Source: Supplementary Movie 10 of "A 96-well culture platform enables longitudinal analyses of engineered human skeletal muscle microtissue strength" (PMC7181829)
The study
The authors grow human muscle microtissues (hMMTs) from primary human myogenic progenitors in fibrin-containing hydrogel, each anchored around two flexible silicone (PDMS) micro-posts in a well. They stimulate the tissues electrically and use post movement to measure contractile force without removing the tissue.

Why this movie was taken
It is part of testing how hMMTs respond to known compounds. Two bright-field clips, introduced by title cards, show micro-post movement in hMMTs on Day 14 of differentiation: one given vehicle (control), one given 10 nM dexamethasone from Day 7 to Day 14. The movie legend calls the vehicle DMSO; the main text says ethanol. Both are stimulated at 20 Hz (tetanus). Filmed with an iPhone SE on a microscope, so the field is a circle; there is no fluorescent marker and the colour reports nothing specific. The legend says 4X magnification. No clock or scale bar is visible in the frames supplied; playback speed is uncertain.

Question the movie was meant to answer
How does the micro-post move during 20 Hz stimulation in control and dexamethasone-treated tissues, and does the movement differ between them?

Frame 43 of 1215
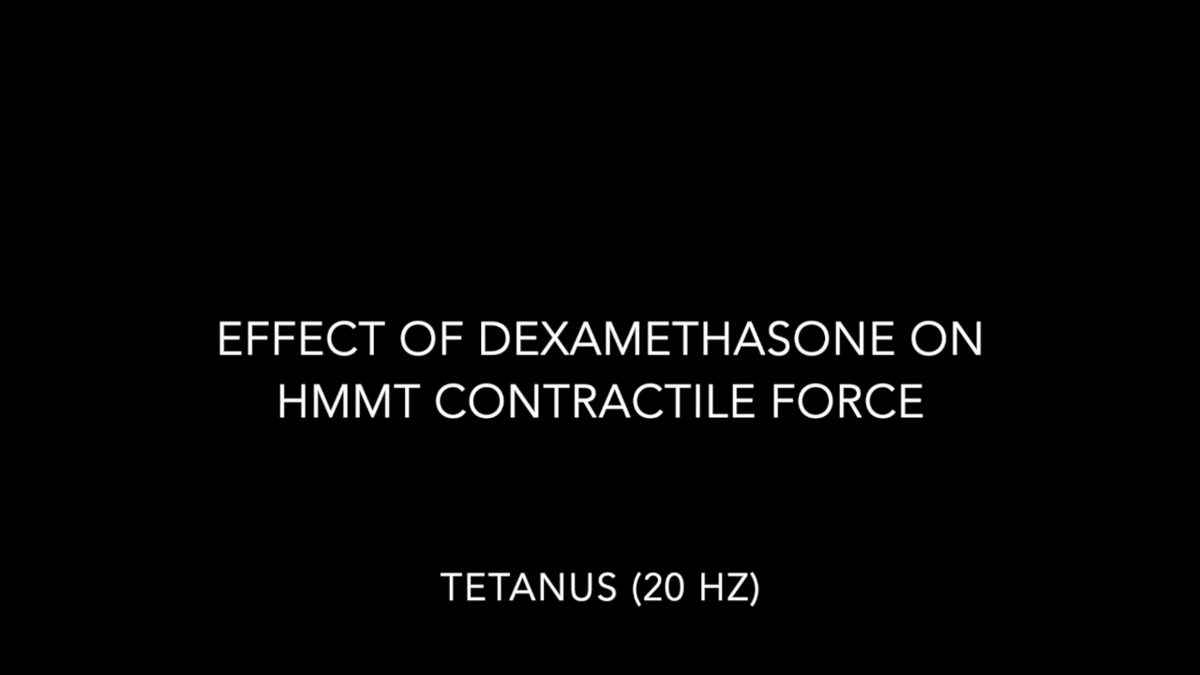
Each tissue in this experiment is a small human muscle, made of multinucleated myotubes that fused from primary myogenic progenitors in a fibrin-containing gel and are anchored around two flexible silicone posts. In skeletal muscle generally, an electrical pulse depolarises the myotube membrane, voltage sensors in that membrane open ryanodine receptors, and calcium leaves the sarcoplasmic reticulum. Calcium binds troponin, myosin pulls on actin, and the myotubes shorten until SERCA pumps the calcium back. At 20 Hz, pulses come every 50 ms, probably too fast for these immature cells to relax fully between them, so twitches should fuse into a sustained tetanus. The posts act as springs: the harder the myotubes pull, the further a post bends inward.

The experiment asks whether a week of 10 nM dexamethasone, from Day 7 to Day 14, changes that pull. Dexamethasone activates the glucocorticoid receptor, which in other muscle systems can drive atrophy through MuRF1 and atrogin-1 at high or prolonged doses, yet can also support myotube differentiation and survival, so the direction is not given in advance.

No tissue is visible yet; this frame is a title card naming dexamethasone, contractile force and 20 Hz tetanus, so resting tension and contraction cannot be judged.

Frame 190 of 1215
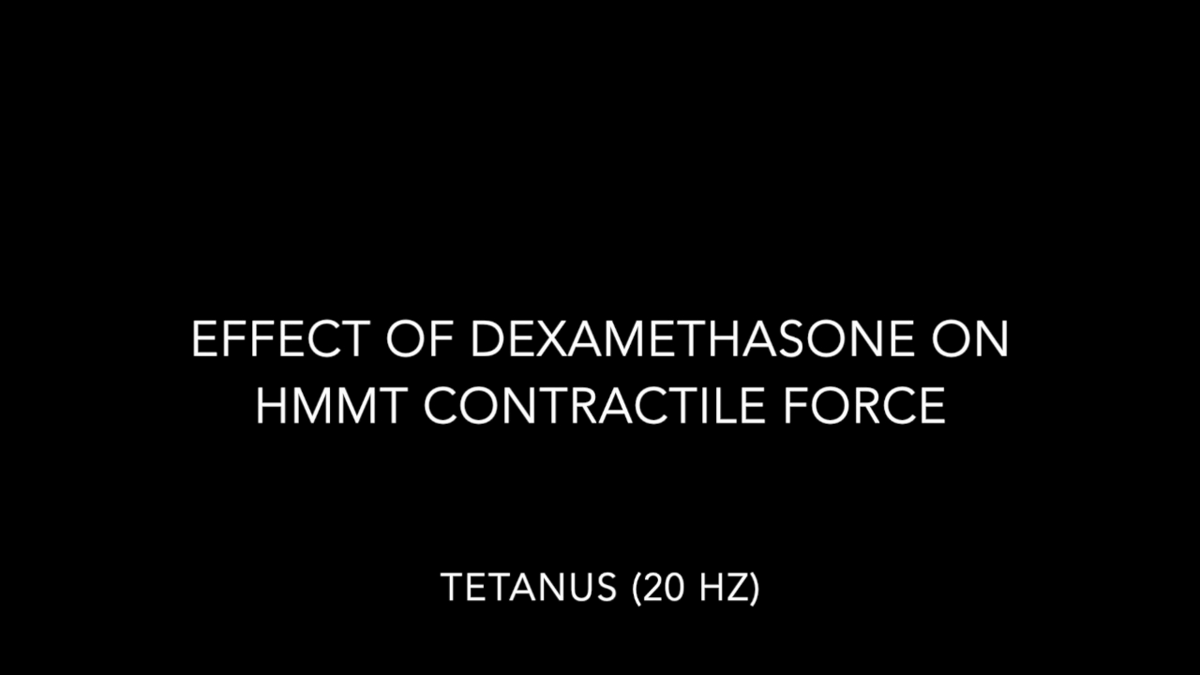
The muscle tissues have still not come into view: the title card stays up through this whole interval, so neither myotube contraction nor post bending can be judged, and nothing here bears on how dexamethasone acts.

When the tissues appear, two quantities will need separating. Even unstimulated myotubes and the remodelled gel around them probably hold the posts under some passive tension, which sets each post's starting position. Active tetanic force is the extra inward travel from that position once the 20 Hz pulses begin, so the fair comparison between vehicle and drug is displacement from rest, not absolute post position. Because the drug was given for a week before filming, any difference would reflect slow changes, such as altered myotube size, sarcomere content or calcium handling, rather than an immediate effect on contraction. One tissue per condition can illustrate such a difference but cannot establish it.

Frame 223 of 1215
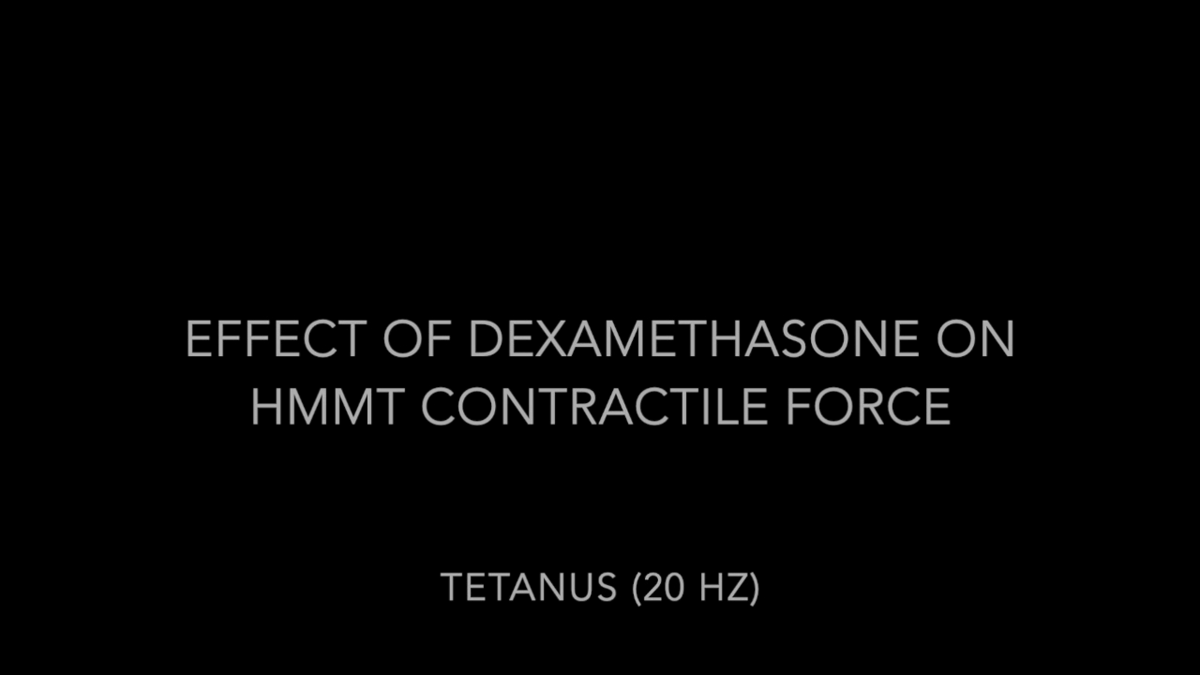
No muscle tissue has appeared yet: the title card is only fading out, so the myotubes' resting tension, their response to 20 Hz pulses and any effect of dexamethasone all remain unobserved.

Once a tissue is in view, the time course of post movement will say as much as its size. In skeletal muscle generally, force climbs over the first pulses of a train because each calcium release adds to what SERCA has not yet cleared, and because shortening sarcomeres must first take up slack in series elastic material, here probably the gel and the tissue's attachment around the post. A post that moves inward and holds would indicate fused tetanus; one that trembles at each pulse would indicate partial relaxation between pulses; one that drifts back during the train would suggest fatigue or failing excitation.

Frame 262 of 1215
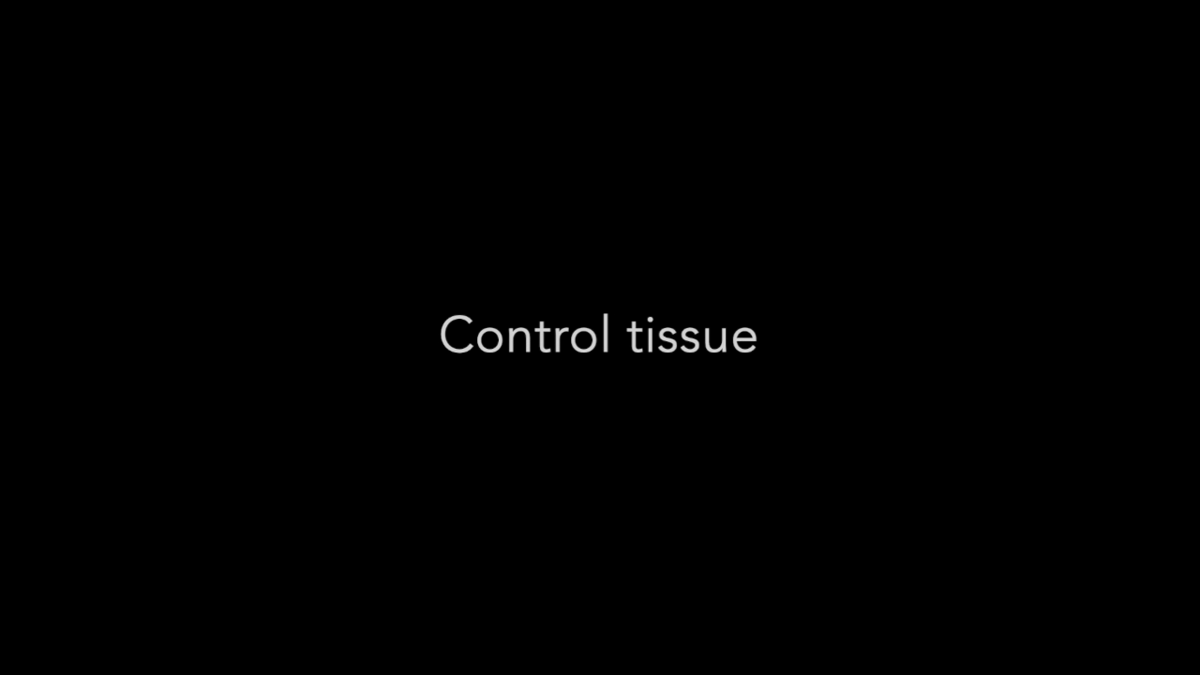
The vehicle-treated muscle is the tissue about to be tested: a new card reads "Control tissue", but no myotubes or posts are in view, so its resting tension and tetanic pull remain unobserved.

This tissue sets the baseline for the comparison. It reached Day 14 with carrier solvent in place of the drug, so its post travel should report what the myotubes build by differentiation in this culture, including sarcomere assembly and coupling of the membrane to calcium release. The legend and main text disagree on whether that solvent was DMSO or ethanol; this matters little if both tissues received the same small amount. The control is also not necessarily free of glucocorticoid signalling, since serum or medium supplements can carry some, so the contrast is best read as added dexamethasone against whatever background the medium provides.

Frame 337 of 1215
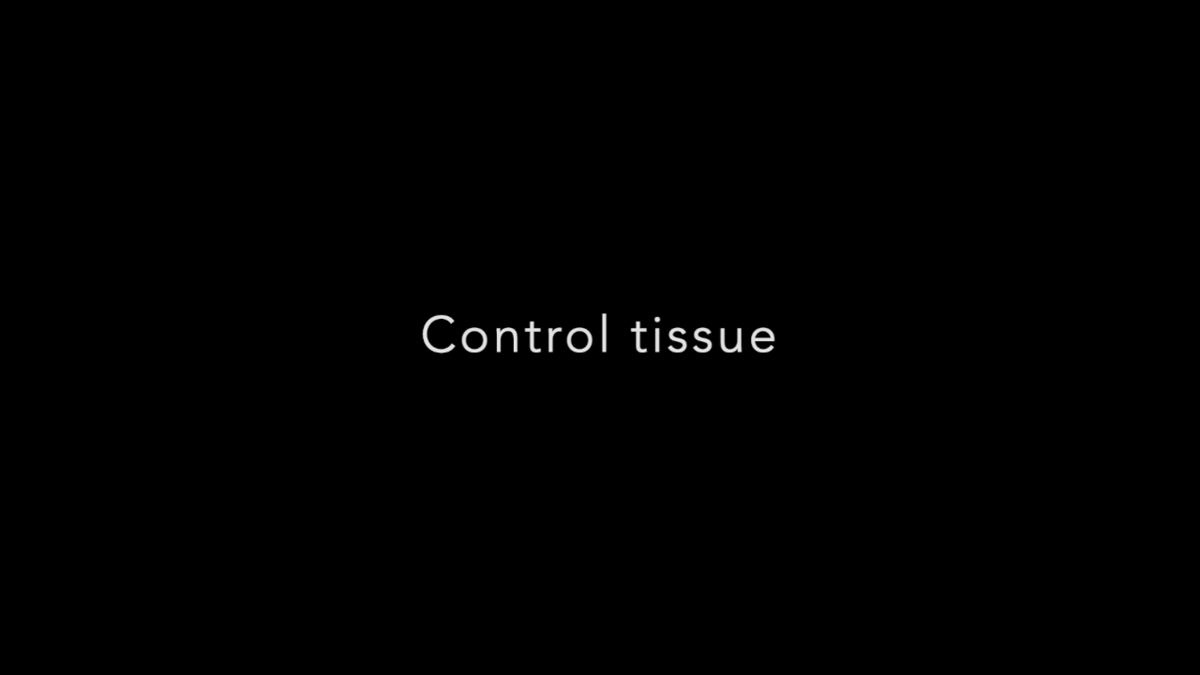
The vehicle-treated muscle is still out of view: its title card stays up throughout and is only starting to fade, so the myotubes' resting tension and their response to 20 Hz pulses remain unobserved.

When the tissue appears, post travel will report the summed pull of many myotubes rather than the strength of any one. Force reaching the post depends on how many myotubes fused, how well they align along the axis between the posts, how much of each is filled with working sarcomeres, and what fraction the electric field actually excites. Myotubes lying across that axis would contract yet bend the post little. A large displacement would therefore show that excitation, calcium release and force transmission all work together in this tissue, whereas a small one could arise from a fault at any of these steps and would not by itself identify which.

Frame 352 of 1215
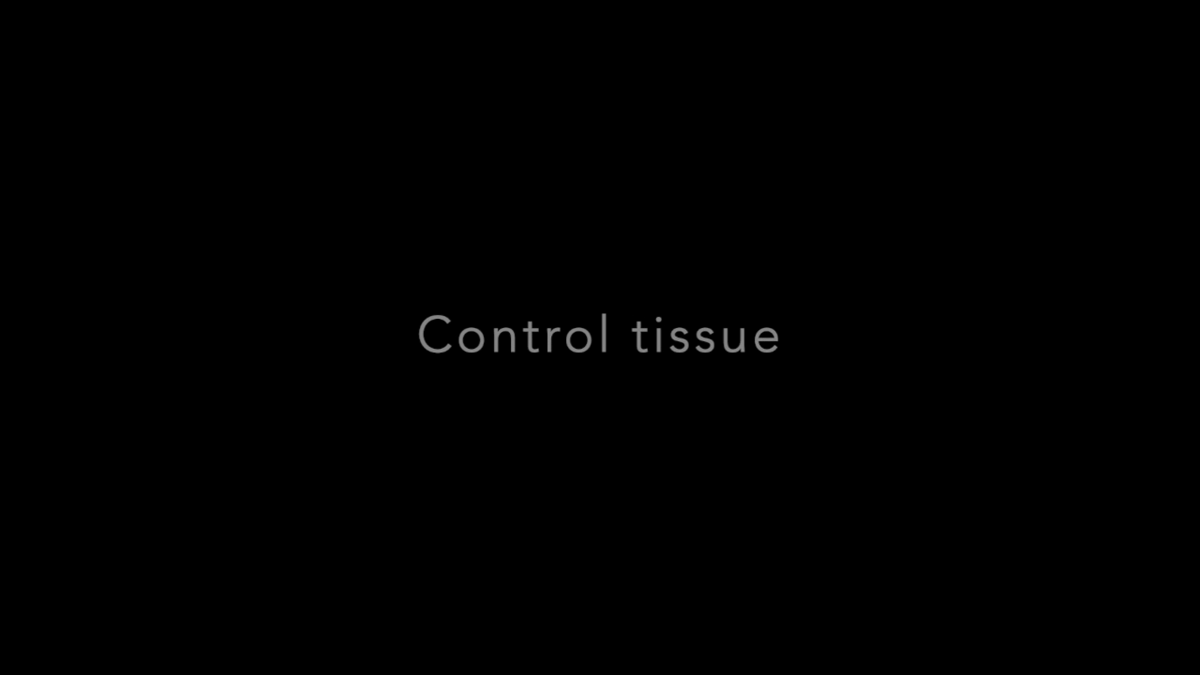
The vehicle-treated muscle has still not appeared: its title card is only fading, so nothing about the myotubes' resting tension or their response to 20 Hz pulses can be read from this interval.

Once the clip opens, the first thing to establish is whether the myotubes are quiet before stimulation. Cultured human myotubes can twitch spontaneously in some preparations, and any such movement would blur the resting post position from which tetanic travel is measured. A post that stays still and then moves when the train begins would tie the contraction to the electrical pulses. Its return after the train would be just as informative, because relaxation depends on SERCA clearing calcium and cross-bridges detaching, while the bent post's elastic recoil re-lengthens the tissue.

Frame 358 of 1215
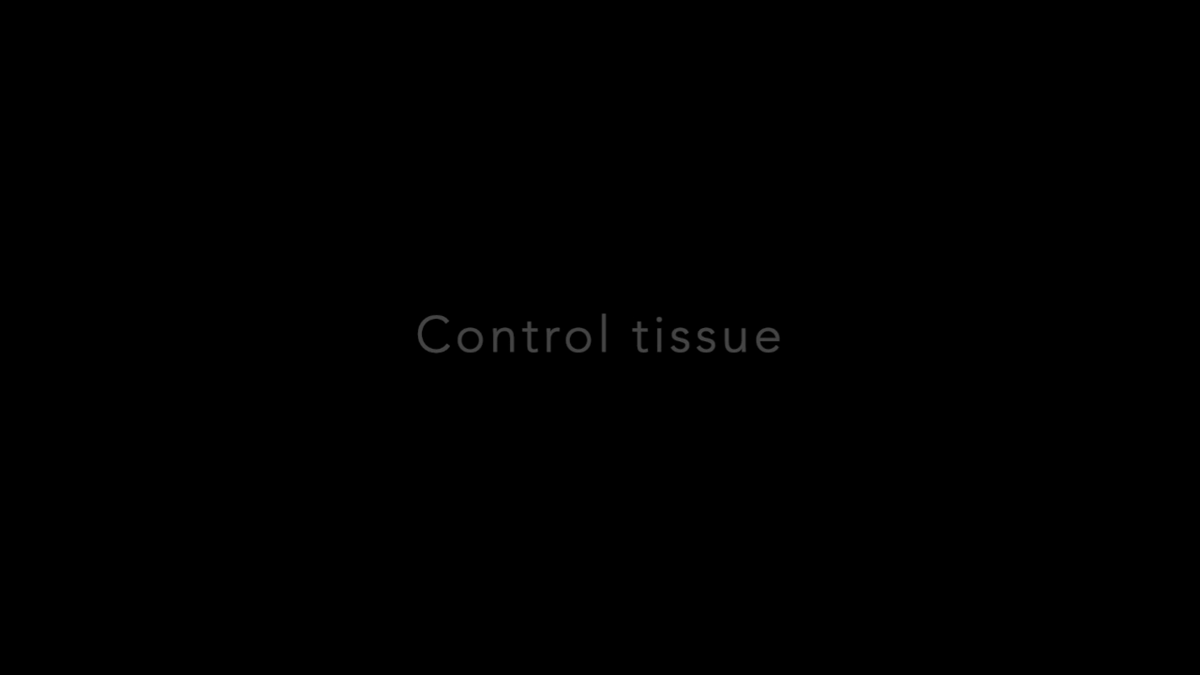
The vehicle-treated muscle remains out of view: its title card has dimmed further but not cleared, so the myotubes' resting tension, excitation and tetanic pull are all still unobserved, and the interval neither supports nor weakens anything said so far.

One point will matter for reading the clip. The two posts and the tissue between them form a closed mechanical loop, so at steady contraction each post should carry about the same pull. If the posts are equally stiff and the tissue sits at a similar height on each, one post's travel can stand for the whole tissue's force. A tissue seated higher on the post would bend it further for the same pull, so a difference in travel between vehicle and drug would reflect myotube strength only if seating height is similar.

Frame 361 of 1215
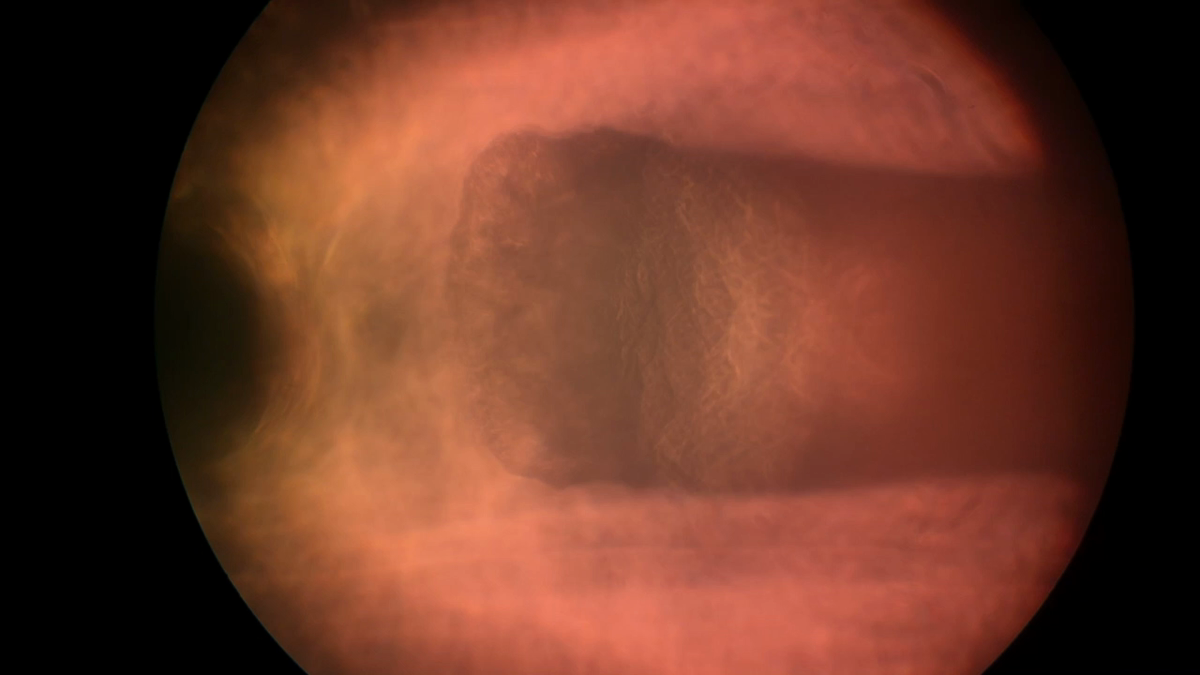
The vehicle-treated muscle is now in view, but this first sight of it says nothing yet about contraction, since the clip has only just opened and there is no earlier position to compare with. The rough, rounded structure in the middle of the field is probably the end of a silicone post. In another recording of this platform that shows the whole well, the muscle runs inward from the post as a darker band, about as wide as the post where it attaches, against a brighter, streaked well floor. By that comparison the dark, straight-edged band leading away from the post is probably muscle, or muscle together with the leaning post shaft, lying out of focus, while the brighter zones flanking it may be well floor rather than tissue.

Fine fibres curve around the dark rounded area at the edge of the field, on the far side of the post from that band. They look aligned by tension, but whether they belong to the working muscle or to cells and gel left along the well wall is not clear.

Individual myotubes and striations cannot be resolved here, so sarcomere maturity is unknown. Whether stimulation has begun is also unclear, so this position cannot yet be taken as rest.

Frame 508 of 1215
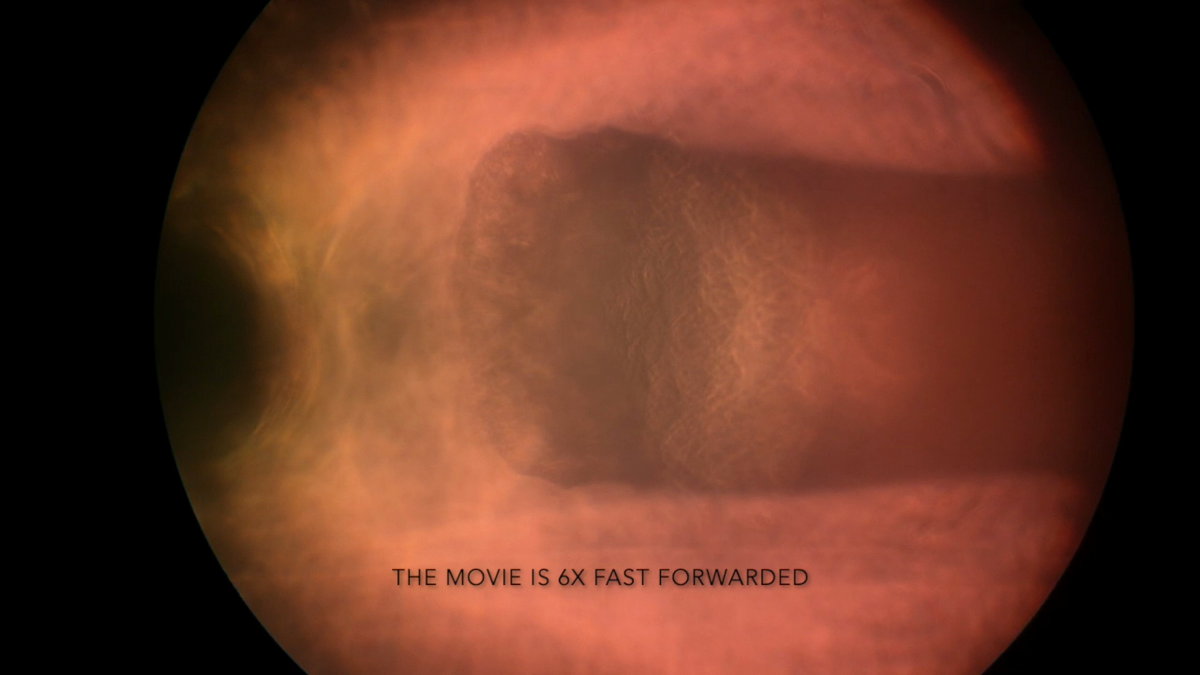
The vehicle-treated muscle is quiet at first and then contracts in two separate, sustained bouts. The post holds still until about frame 403, then swings away from the dark rounded area by nearly 5% of its own width; about two thirds of that travel comes quickly, and the rest creeps on until the pull stops at about frame 424. It recoils almost fully, then a second bout from about frame 469 to 496 carries it nearly as far, and at the end of the interval it is still recoiling. The dark area, the fibres beside it and the bright side zones stay fixed, so this is the post bending and not the stage drifting. Because a muscle can only pull on its anchor, this direction is probably inward and the tissue's centre lies on that side.

The still start, abrupt onsets and held pulls fit 20 Hz trains far better than spontaneous twitching, although no stimulus marker is shown. The slow climb within each bout suggests that force is still building as calcium accumulates and series elastic material is stretched, with no sag. On release the post covers half its return in about eight frames, which reflects calcium clearance and cross-bridge detachment together with the viscoelastic recoil of gel and silicone.

The caption gives 6x speed, so at ordinary playback rates several 20 Hz pulses would fall between frames, and the smoothness of these bouts cannot by itself prove fused tetanus.

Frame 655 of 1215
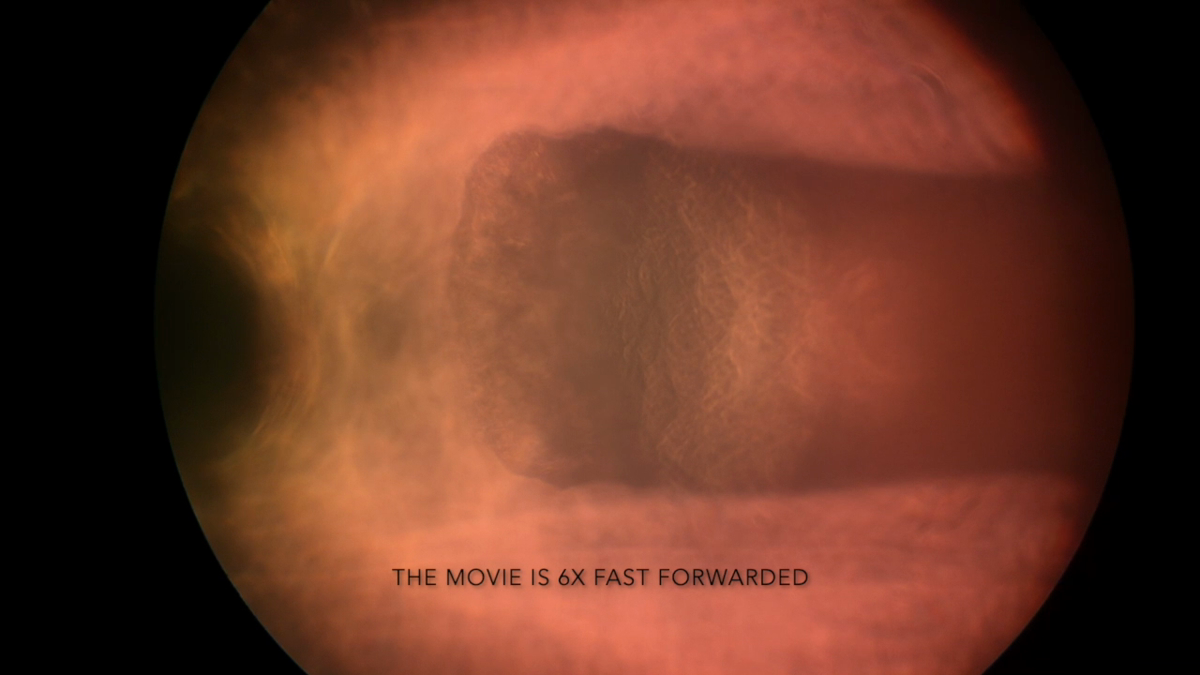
The vehicle-treated muscle keeps responding in the same rhythm: it finishes relaxing from the previous bout, then pulls the post away from the dark rounded area twice more, from about frame 535 to 562 and from about 601 to 628. Onsets are spaced a nearly constant 66 or so frames apart, each pull is held and still creeping upward when it ends, and the post then recoils, which strengthens the case that imposed 20 Hz trains are driving it. Regular bouts mean the myotubes regain excitability and reload calcium stores between trains.

The response is not perfectly maintained. Measured from the position just before each bout, travel falls from about 4.8% of post width in the first bout to about 4.3% and then 4.1% here. At the same time the post no longer returns completely, keeping an offset of about a tenth of the peak at the end of the interval. Mild fatigue or reduced calcium release could lower the pull. Slow stretch of the gel or slight creep of the tissue on the post could also reduce travel, and residual tension would leave the offset.

The fibrous texture over the post shifts with it, so that material is either fixed to the silicone or part of its surface. This sequence is the baseline for the dexamethasone-treated tissue.

